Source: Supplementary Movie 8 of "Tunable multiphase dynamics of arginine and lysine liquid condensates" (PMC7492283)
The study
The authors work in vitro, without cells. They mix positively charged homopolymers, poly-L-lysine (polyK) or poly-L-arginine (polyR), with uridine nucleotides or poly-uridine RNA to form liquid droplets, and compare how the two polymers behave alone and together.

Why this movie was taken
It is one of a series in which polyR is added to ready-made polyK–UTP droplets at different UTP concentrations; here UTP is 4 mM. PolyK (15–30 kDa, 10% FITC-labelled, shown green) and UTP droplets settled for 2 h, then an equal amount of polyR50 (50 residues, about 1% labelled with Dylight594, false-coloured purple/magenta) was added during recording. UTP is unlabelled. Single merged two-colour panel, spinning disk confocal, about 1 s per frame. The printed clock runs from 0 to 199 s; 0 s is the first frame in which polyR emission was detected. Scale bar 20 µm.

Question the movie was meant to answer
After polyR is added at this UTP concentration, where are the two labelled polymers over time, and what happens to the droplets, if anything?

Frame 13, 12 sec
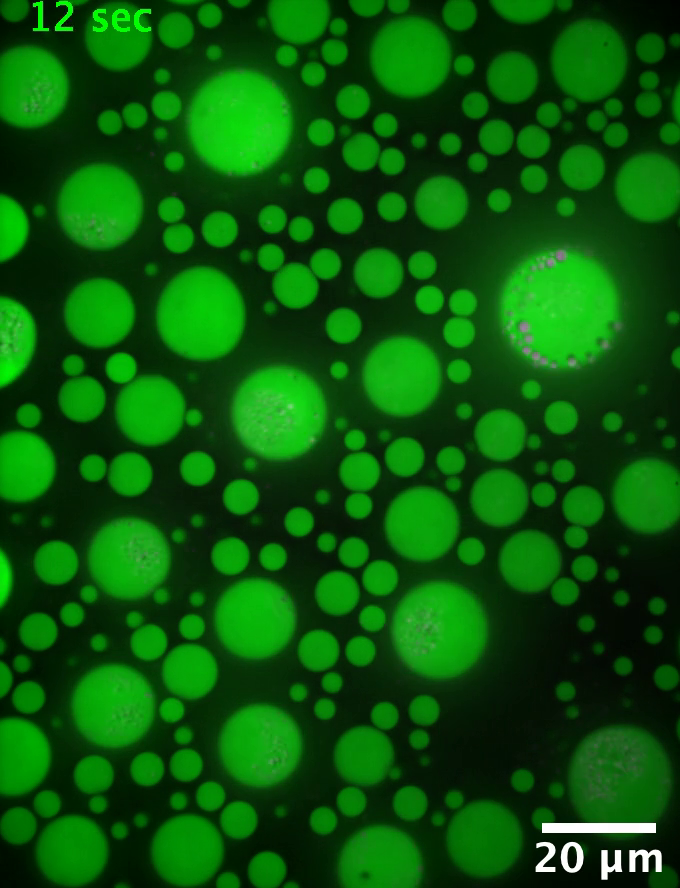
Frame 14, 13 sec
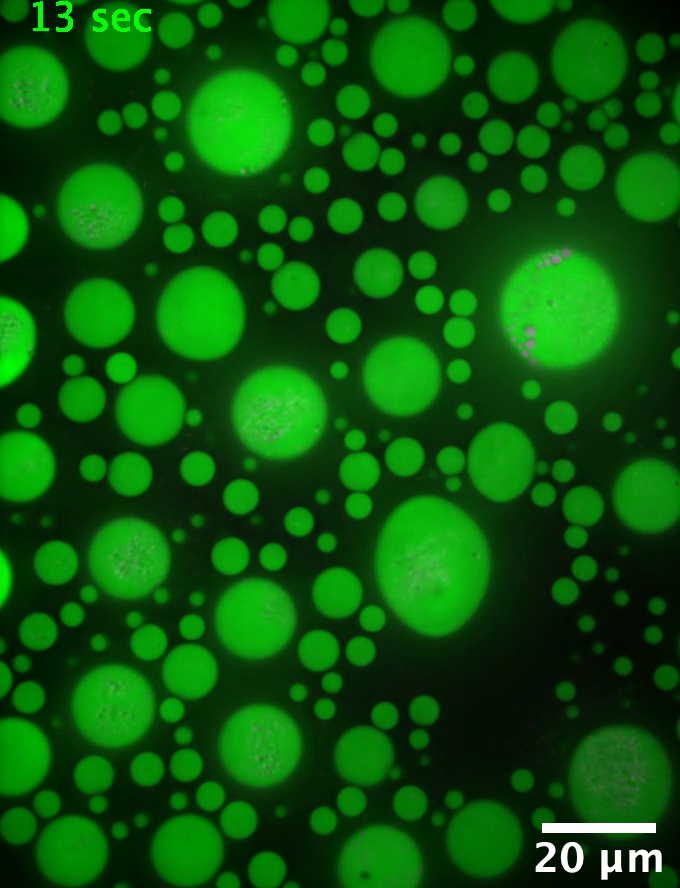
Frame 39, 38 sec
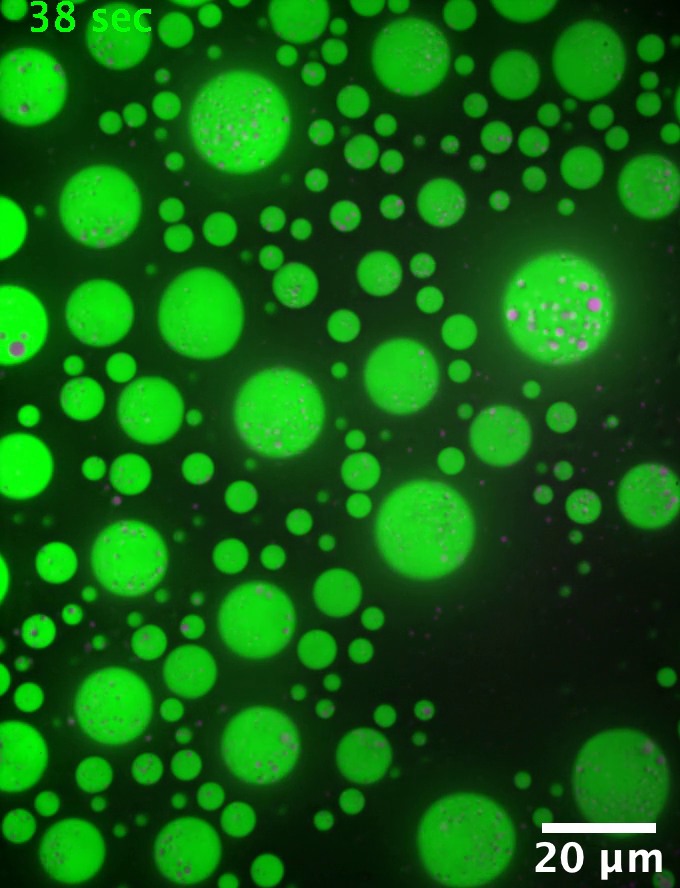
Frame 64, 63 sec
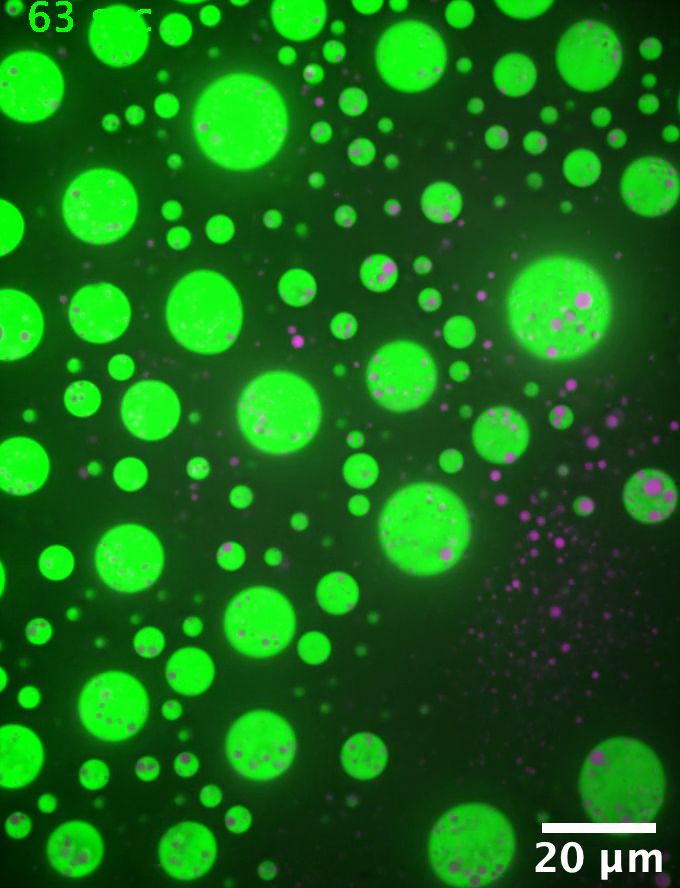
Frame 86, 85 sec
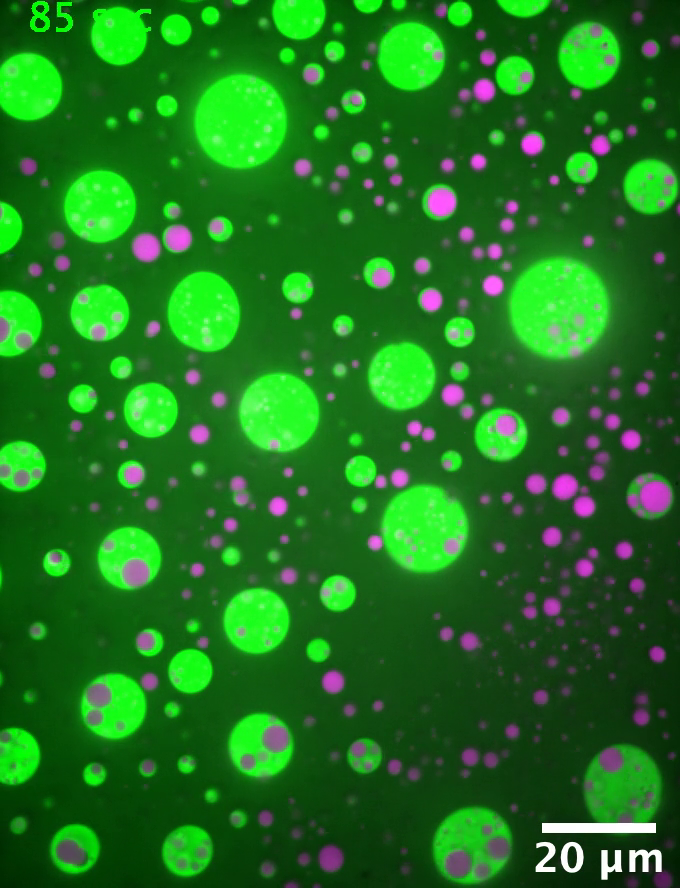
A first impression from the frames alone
Replacement passes through a transient multiphase state: polyR condenses inside polyK, becomes the core, and polyK dissolves from outside. Seen: FITC-poor polyR beads appear at the rim or within polyK droplets from about 8-12 s. They coarsen into one or two cores, while polyK shrinks to a shell or crescent and vanishes from most droplets by about 155-168 s. The polymers never visibly mix. Established: guanidinium generally binds phosphate and bases more strongly than lysine's amine. Inference: polyR captures UTP within the host droplet, so two immiscible coacervates coexist only while enough UTP is left for polyK. A nested condensate here would be a kinetic intermediate at 4 mM UTP and not a stable architecture.

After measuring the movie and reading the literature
PolyR cores form inside and replace polyK droplets
When polyarginine is added to polylysine–UTP droplets at 4 mM UTP, polyarginine beads form in the lysine droplets, merge into cores and replace them within about three minutes, which is the inversion the source paper describes; the paper also shows lysine shells coming back later and lasting a day, so the nested state is not just a passing stage.

Polyarginine (polyR) and polylysine (polyK) both condense with UTP into liquid droplets. Here polyR is added to ready-made polyK–UTP droplets at 4 mM UTP. The first reader saw polyR condense inside the polyK droplets, become the core, and the polyK shell vanish.

The pixels confirm this, most fully in medium and large droplets. Of 69 droplets that neither fused nor moved, all 69 held polyR beads before losing their shell, 57 passed through a core-plus-shell stage, and all 69 had lost the shell by 168 s. A polyR core remained in place in 23 of 25 droplets of at least 3 µm radius, but in only 21 of 44 smaller ones. The two biggest droplets, outside the sample, lasted to about 190 s or beyond. Beads appear first at the rim of the largest droplet. Across the field, spots inside hosts outnumber those outside by 136 to 2 at 11 s, though many polyR droplets form outside later. PolyK-only area falls from 48% of the field to 0.4%.

The sequence repeats in 3 of 3 other movies where polyR is seen entering polyK: 1.5 and 3 mM UTP and pU10. At 15 mM UTP droplets keep their size, but polyR is not visible in that file.

UTP was never imaged and there is no matched addition of buffer, so competition for UTP is inferred, though the dependence on UTP concentration supports it. The source paper already says so: polyR nucleates in polyK droplets, competes for UTP and releases polyK, more slowly at higher UTP (Figs 5 and 6; Supplementary Fig. 7).

The reader's last step fails. It called nesting at 4 mM a kinetic intermediate, not a stable architecture. Premixed samples at 4 mM are nested from 5 min to 24 h, and after inversion polyK re-condenses around polyR over hours and persists at least a day. The first shell is transient; nesting is what the system returns to. Why it overshoots is untested.

One detail was not found in the parts read: hosts brighten while shrinking (38 of 39 droplets), then dim, with total polyK signal falling throughout. Densification is possible, but dequenching or out-of-focus light could give the same signal.

Verdict: a real event and a main result of the source paper; low interest as a new finding.

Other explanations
1. Dilution or buffer effect dissolves polyK without polyR: against, beads come first in 69/69 and 15 mM droplets keep their size; but no matched 4 mM control exists and polyR is not visible in the 15 mM file. 8%.
2. Bleaching or focus drift mimics loss: against, 15 mM droplets fade to 0.60 by frame 301 with no size change, while here boundaries retract and outside FITC rises. Under 2%. Bleaching may add to the late fall of outside FITC.
3. PolyR droplets form outside and are swallowed: against, 40 spots inside and 0 outside at 8 s, 136 and 2 at 11 s. For: the first beads of the largest droplet sit at its rim, so formation at the interface cannot be told from formation inside, and droplets below resolution could enter. 10%.
4. 4 mM UTP cannot support two phases: against, premixed and 24 h images. 3%.

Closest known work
Nearest: PMC7492283 (source, opened): same movie, same sequence, same proposed mechanism. It differs from the reader in showing that nesting returns and lasts. What is left as new is small: per-droplet counts, longer life of larger shells, and host brightening.
PMC12232295 (opened, passages): UTP/poly-L-lysine/oligo-R10 droplets with UTP/R10 core and UTP/pLL shell as a nested architecture; it changes wetting with alpha-synuclein, not replacement.
PMC9828839 (opened, passages): fuelled two-polyanion/peptide droplets that lose a shell as the shared peptide falls; same idea of kinetic control, different chemistry, and the shell fragments.
PMC7870978 (search abstract only): competition for a shared partner demixes condensates into coexisting phases.

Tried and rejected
Component tracking from droplet centres failed for droplets that fused or moved (zeros). Fixed windows then counted moved droplets as lost and gave 88% bead-before-loss over 99; removing 30 jumpers gives 69/69. My first draft said rim and interior beads appear together; the frames show rim first, so this is withdrawn. Clipped green was not used for late shell brightness. A check used a wrong file name. Searches for protamine-type displacement gave nothing closer.

